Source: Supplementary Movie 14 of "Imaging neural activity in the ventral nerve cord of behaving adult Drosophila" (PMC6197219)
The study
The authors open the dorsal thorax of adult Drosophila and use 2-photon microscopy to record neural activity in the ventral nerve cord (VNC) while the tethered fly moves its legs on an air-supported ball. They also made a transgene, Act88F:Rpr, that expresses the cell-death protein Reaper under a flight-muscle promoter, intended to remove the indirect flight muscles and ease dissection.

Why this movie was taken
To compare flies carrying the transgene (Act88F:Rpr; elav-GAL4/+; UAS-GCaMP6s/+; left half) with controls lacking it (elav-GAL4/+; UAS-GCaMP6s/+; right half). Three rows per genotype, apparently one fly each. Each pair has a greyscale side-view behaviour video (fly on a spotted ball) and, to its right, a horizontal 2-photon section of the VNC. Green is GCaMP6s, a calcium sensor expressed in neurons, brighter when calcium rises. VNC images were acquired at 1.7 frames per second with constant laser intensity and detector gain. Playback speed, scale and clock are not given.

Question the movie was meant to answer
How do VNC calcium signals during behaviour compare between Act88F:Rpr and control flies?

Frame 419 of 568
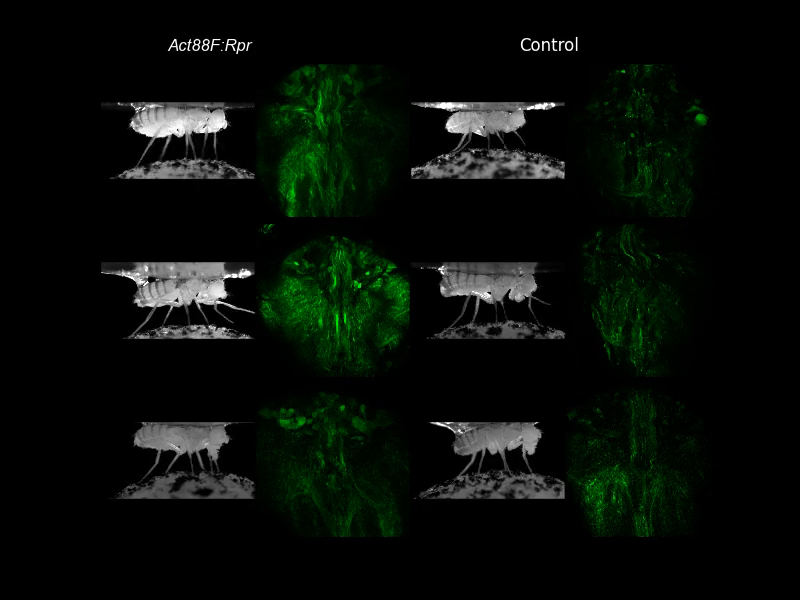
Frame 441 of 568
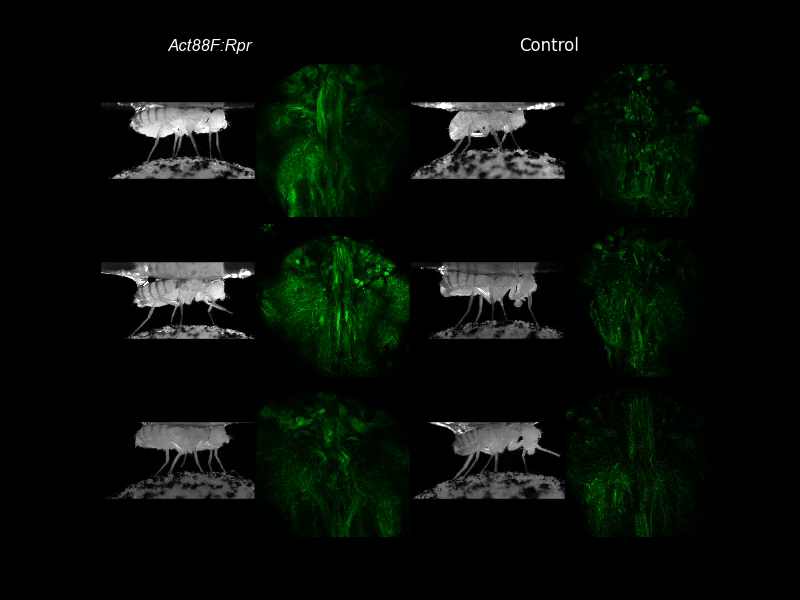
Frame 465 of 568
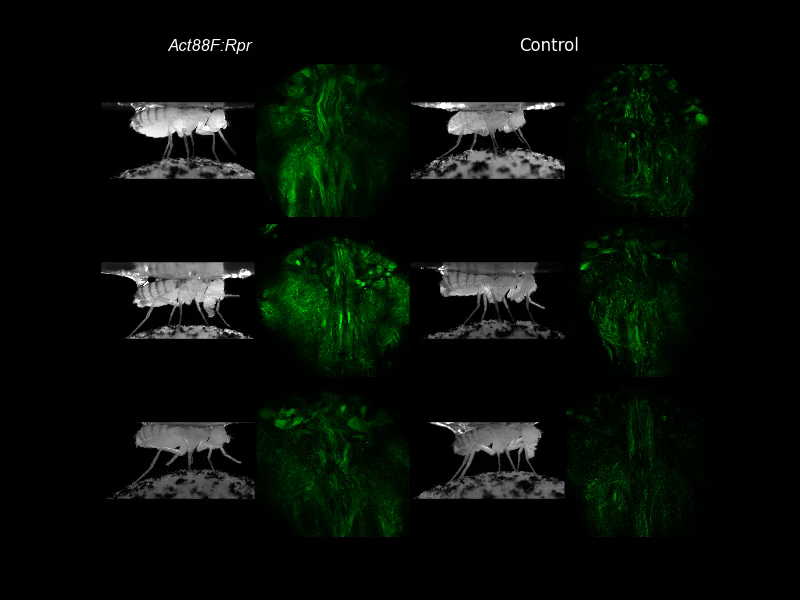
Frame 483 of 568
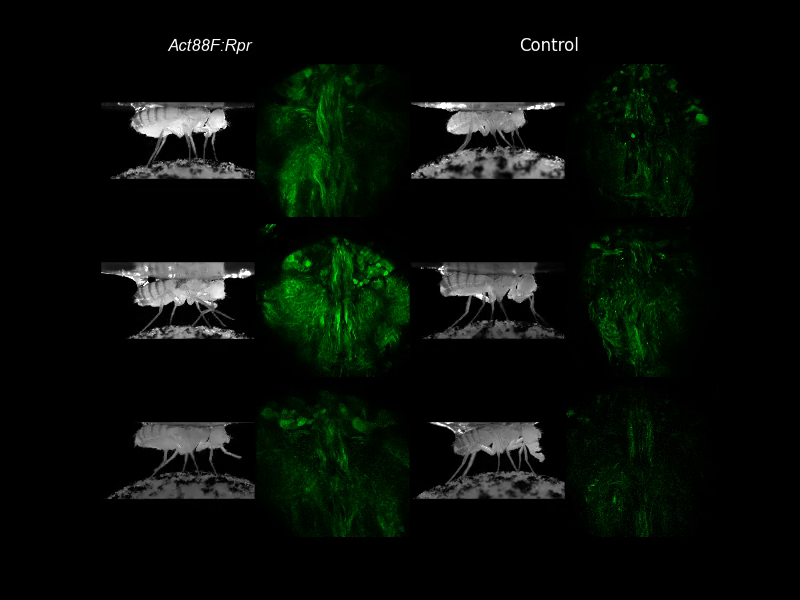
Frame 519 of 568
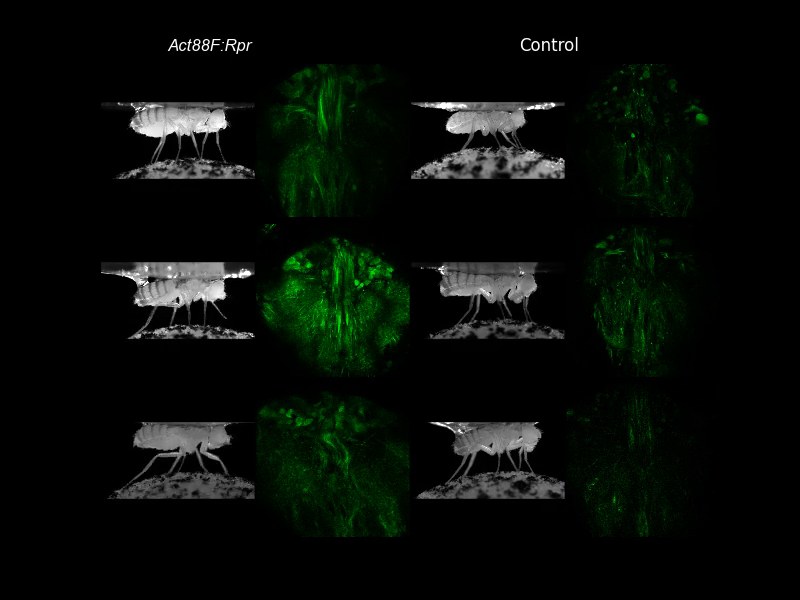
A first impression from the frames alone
Cord signal peaks during paired foreleg movement rather than during walking. Frames: neuropil GCaMP6s reaches its movie maximum, about 2.2 times its lowest standing level, while both forelegs are stretched and crossed before the head and the fly steps little. An earlier paired-foreleg episode (about 419-441) also has high signal. The same cord stays low when the proboscis extends over planted legs (346-363). Inference: foreleg rubbing may recruit this section as strongly as walking, through premotor drive, foreleg touch and proprioceptive feedback, or both. Caveat: anterior somata enlarge and midline axons rearrange in the same sections, so displacement adds an unknown part.

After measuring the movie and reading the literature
Foreleg rubbing excites foreleg cord like walking
In one fly, the outer parts of the front-leg nerve centre glow brighter while it rubs its front legs than in its earlier walks; in a second fly with a reference dye, rubbing about matches walking, and the source paper already maps this kind of grooming and walking activity.

Two results speak against the strong form of the claim. In the second fly that can test it, foreleg rubbing does not reliably exceed walking. In the fly of the claim, walking just after the episode is nearly as bright overall as the episode itself.

The front-leg segment of the cord drives the forelegs both in walking and in grooming. The cord picture changes only every 17-18 movie frames, so the claimed event is two pictures, and the second overlaps resumed stepping.

What is seen, in one fly, is regional. Across five pictures from two foreleg episodes, left anterior-lateral neuropil exceeds the earlier walking maximum in five of five, or four of five after registration, but beats later walking in only two of five. The right lateral edge exceeds earlier and later walking in five of five. Left medial-posterior neuropil does so in none, right central in one. Proboscis extension over planted legs leaves the cord near baseline. Resemblance to the mean picture is lowest in two of the foreleg pictures, so tissue moved, and there is no reference colour in Movie 14 to correct for depth.

Supplementary Movie 2 has one. In that fly forelegs stretch out in the same way on a stationary ball. By GCaMP/tdTomato ratio, foreleg bouts exceed the preceding walk in three of five in right anterior-lateral neuropil, four of five right posterior, one of five left anterior-lateral, none left posterior; without the ratio the first count drops to one of five. In the clearest bout the right anterior-lateral rise is +214% against +204% in walking, with tdTomato nearly flat. So the grooming signal is calcium there and as strong as walking on one side. A lateral pattern of excess is not repeated: the right posterior box also favours grooming.

The source paper already shows this. Fig. 2 maps grooming and walking weights in this neuromere, with a grooming-selected trace peaking in grooming at heights similar to the walking-selected trace in walking. Methods define grooming by foreleg motion before the fly, and Movie 6 shows the labels. Movie 14 was offered only for genotype comparison. Later work finds single ascending neurons confined to this neuromere that encode foreleg behaviour.

I judge it about 75% likely that most of the lateral rise in this fly is foreleg-linked calcium comparable to walking, with displacement and carried-over walking signal adding an unknown share. Whether it is premotor, touch or posture signal is untested. What remains new is one more fly.

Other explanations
1. Tissue displacement alone: about 12%. For: lowest image similarity in two of the foreleg images, the left anterior somata brighten, no reference. Against: excess survives registration in 4/5 and 5/5 images, medial-posterior does not rise (0/5), tdTomato is nearly flat in Movie 2 during the same behaviour.
2. Carried-over walking signal or a raised late level of the recording: about 10% as the whole account, likely as a part. For: sensor decay about 1 s; 2 of 3 later walking images also exceed the earlier walking maximum on both sides. Against: the fly steps little at 441-466 while lateral signal rises; the right edge exceeds later walking 5/5.
3. Act88F:Rpr effect: under 3%. A fly without the transgene shows strong grooming signal (Movie 2), and the authors saw no qualitative difference; with one fly this is not a test of genotype.
4. Proboscis extension as driver: no rise at 346-362; it is also out at about 458-468, so a contribution there is not excluded.

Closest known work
PMC6197219 (source, opened): nearest. Same neuromere, pan-neuronal GCaMP6s, same foreleg behaviour, with tdTomato; differs in fly, driver line and no Act88F:Rpr. Left as new: only that one more fly shows it. 
PMC10076225 (passages opened): ascending neurons confined to the prothoracic neuromere encode foreleg-dependent states such as eye grooming; single cell types, not bulk neuropil. 
PMC9411199 (passages opened): long-term cord imaging; passages returned give no grooming map. 
PMC12844901, PMC13009157 (not opened, abstract openings): inhibitory grooming circuits and a leg-limit proprioceptor; possible sources, not tests.

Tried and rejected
Whole-panel mean as evidence of excess: rejected (2/5 images, at most about 11%). Treating 466-500 as 35 samples: it is two images. GCaMP alone without the ratio in Movie 2: right anterior-lateral excess over the preceding walk falls from 3/5 to 1/5 bouts, right posterior stays 4/5, left anterior-lateral 1/5, left posterior 0/5, so the small ratio excess partly reflects slightly lower tdTomato. A sixth detected bout (86.6 s) had no cord image; the 162.3 s bout has one image and is well below walking in all regions. A midline strip and a small posterior-midline box in Movie 2 had wider tdTomato swings (-7 to +15%, -21 to +11%). Other Movie 14 panels as replicates: front-of-head motion mostly follows ball motion; the third control was sampled at chosen frames and the first Rpr fly only by motion trace. First crop in a check was misplaced and redone.

